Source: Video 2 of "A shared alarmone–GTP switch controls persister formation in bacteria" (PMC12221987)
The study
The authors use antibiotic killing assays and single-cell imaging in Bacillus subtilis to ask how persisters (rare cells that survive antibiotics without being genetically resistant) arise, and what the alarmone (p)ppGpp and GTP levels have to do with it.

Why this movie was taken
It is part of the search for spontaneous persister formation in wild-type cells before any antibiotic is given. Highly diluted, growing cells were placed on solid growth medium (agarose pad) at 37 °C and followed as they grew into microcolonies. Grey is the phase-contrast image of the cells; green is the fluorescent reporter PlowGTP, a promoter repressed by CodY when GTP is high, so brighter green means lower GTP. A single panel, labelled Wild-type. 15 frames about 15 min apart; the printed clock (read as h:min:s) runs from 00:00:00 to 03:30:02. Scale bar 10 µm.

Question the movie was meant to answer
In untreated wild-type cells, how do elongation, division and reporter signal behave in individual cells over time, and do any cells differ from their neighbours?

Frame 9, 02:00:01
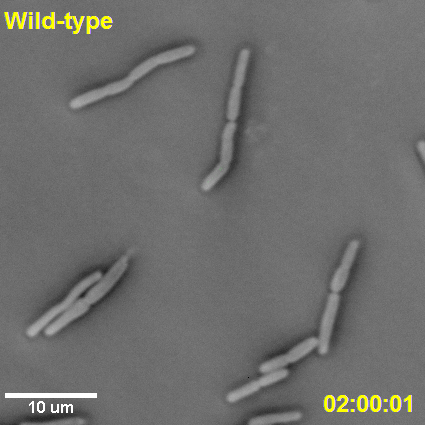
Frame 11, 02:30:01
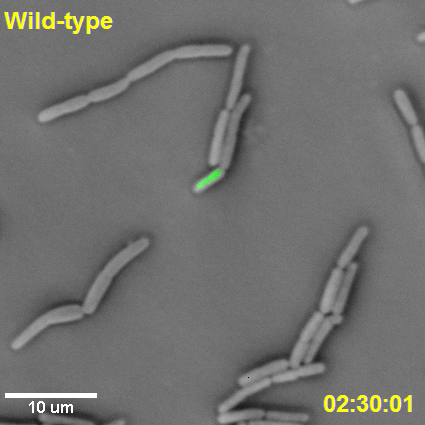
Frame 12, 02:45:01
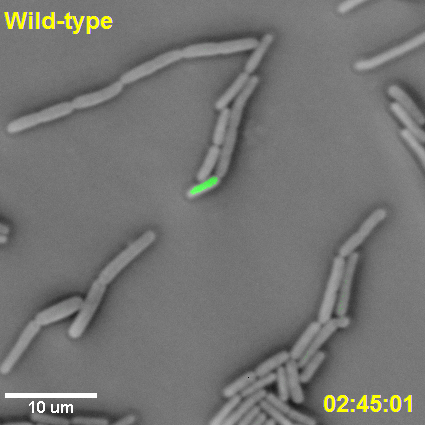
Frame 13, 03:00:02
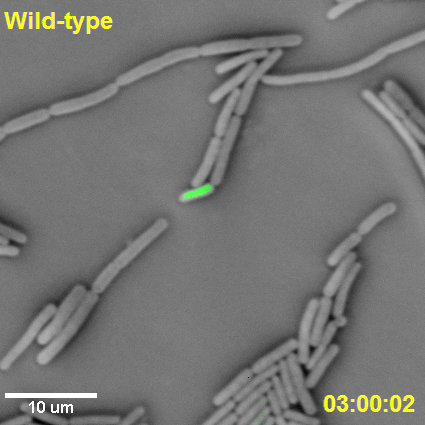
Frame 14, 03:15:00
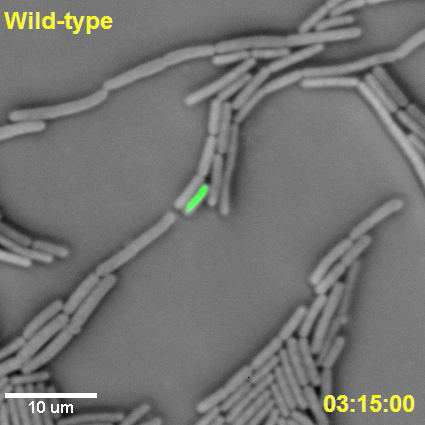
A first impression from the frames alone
One untreated cell turns PlowGTP-bright and stops growing while its sister from the same septum grows fast. Seen: the compartment stays about 3.5-3.7 µm long with no notch from 01:45-02:00 to 03:30. It is faintly lit at 02:00, filled by 02:15 and bright by 02:30. Its unlit sister grows from about 4.5 to 8.5 µm by 02:30 and cleaves by 03:00. Inference: medium and temperature are shared, so the trigger is probably internal. The change looks switch-like, since no other cell reaches even moderate brightness. This is the event the experiment was looking for, so the sharpness and the sister asymmetry are more notable than its existence. Survival of antibiotic is not shown.

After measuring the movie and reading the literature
One dormant glowing cell beside its growing sister
In one untreated colony movie a single bacterium stopped growing and lit up a low-GTP reporter while the sister attached to it kept growing; this is the source paper's own main example, although its published length curve does not match the glowing cell in the movie.

Not tested, and not testable on this file: whether this cell survives a drug or regrows, what its GTP was, and what triggered it. Everything below rests on one bright cell and one sister.

The event is real. A wild-type rod divides at about 90 minutes, and its lower daughter splits at a bend into two compartments with opposite fates. The outer one lengthens from about 1.8 to 3.4 µm up to 01:45, then nearly stops: the green-based length is 3.5-3.8 µm from 02:15 to 03:30, about 4.0-4.2 µm by phase outline. A 9% creep remains, so very slow growth is not excluded. Its sister grows from about 4 to 12 µm by 02:45 (hand-drawn) and is notched by 03:00. Green crosses the display floor at 02:00, is patchy at 02:15, strong by 02:30, and ends sharply at the bend.

The movie cannot show how sharp the reporter change is. Green is exactly zero before frame 9 and pinned at its ceiling from frame 11, hiding slow rises and moderate cells. Two other cells cross the floor faintly at 02:45, and both then fade as if lysing. The bright cell stays intact and is much brighter, so dying is unlikely.

The paper reports this cell. It is arrowed in Fig. 3e, one of ten entries in about 30,000 events. At population level, about 80% of sorted bright cells survive vancomycin, and a Pveg control addresses accumulation. A spontaneous low-GTP persister is therefore the best explanation. An internal trigger is inference; the authors allow for local stress.

One mismatch I did not find discussed. Fig. 3f, captioned as this trace, has length reaching 9.3 µm and stopping at 165 minutes as GFP reaches about 560. The arrowed cell is about 4 µm and stopped by 105-135 minutes. Founder lengths agree with the plot to one factor (about 1.2), the plateau does not (about 0.44). In the mutant movie one factor (0.70-0.77) fits both ends, but it differs from the wild-type factor, so absolute calibration is uncertain. The trace may treat two compartments as one cell or be paired with the wrong panel. The paper's other traces show the reporter rising first, and averaging, maturation lag and the hidden low range prevent a conclusion about order even here.

The sister comparison has precedent in E. coli, and pole age cannot be tested with one event. The finding is sound but already the paper's own example; what is left is the mismatch in one trace.

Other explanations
1. Arrest came first and green is accumulation of stable GFP. For: arrest falls at or before display-floor onset, and a non-dividing cell stops diluting GFP. Against: the Pveg control; the paper states reporter rise before arrest in all its wild-type traces; the display floor hides earlier green. About 15% as the main cause in this cell.

2. Dying cell. For: 2 of 2 weakly green cells at lower right fade afterwards. Against: the bright cell is far brighter and keeps its phase contrast and shape for at least 75 min; sorted bright cells survive. Regrowth not seen. About 5%.

3. Display artefact. For: hard floor and clipping. Against: same cell lit in 7 of 7 consecutive frames and moving with its phase outline. Under 2% for the event; the display probably does add to its apparent sharpness.

4. Old-pole bias: the bright cell carries the founder's outer pole. One event, not testable; about 10%, and not exclusive of the others.

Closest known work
Nearest: PMC12221987 (source, opened). Same cell and same conclusion; it marks entry at 165 min and I found no discussion of the sister. Left as new: only the description of this one sister pair and the mismatch between trace and movie.

PMC11722536 (preprint of it, opened): same claims and same Fig. 3e-f and Video 2 captions.

PMC6465370 (E. coli, opened; only the abstract and reference passages came back): live imaging of stochastic persister appearance with normally growing ancestors and sisters. Differs: (p)ppGpp induced through tRNA charging, other species, and no single-cell correlation between (p)ppGpp and tolerance. The general sister comparison is therefore not new.

PMC11963536 (E. coli, opened at passages): old daughters more prone to arrest, but no spontaneous arrest in 11,496 stable exponential cells. Differs: no GTP reporter.

Not opened, listing only: PMC3084206, PMC4366234.

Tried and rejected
- Brightness as a test of switch sharpness: rejected, overlay floored and clipped.
- A calibration error to reconcile Fig. 3f with the movie: not supported for WT. Movie/plot for the founder is about 4.2/3.4 at 0 min and 11.4/9.3 at 90 min (both about 1.2; a check, feret), but the bright-cell plateau is about 4.1/9.3 (about 0.44). Positive control, 1 of 1: Video 3's bright cell is 2.85 to 5.5 µm (hand endpoints) against about 4.1 to 7.2 plotted, 0.70-0.77 at both ends. That factor differs between the two strains' movies and I cannot explain why, so the absolute calibration of the plots is itself uncertain.
- Second wild-type switch in the field: rejected, the weak cells at lower right fade.
- Frame 9 bend length as a precise stop time: rejected, poor fit.
- Fig. 3f as the sister's length: the rise (5.2 to 9.3 µm) is of similar size to the sister's, but the plotted plateau does not fit a sister near 12 µm at 165 min.

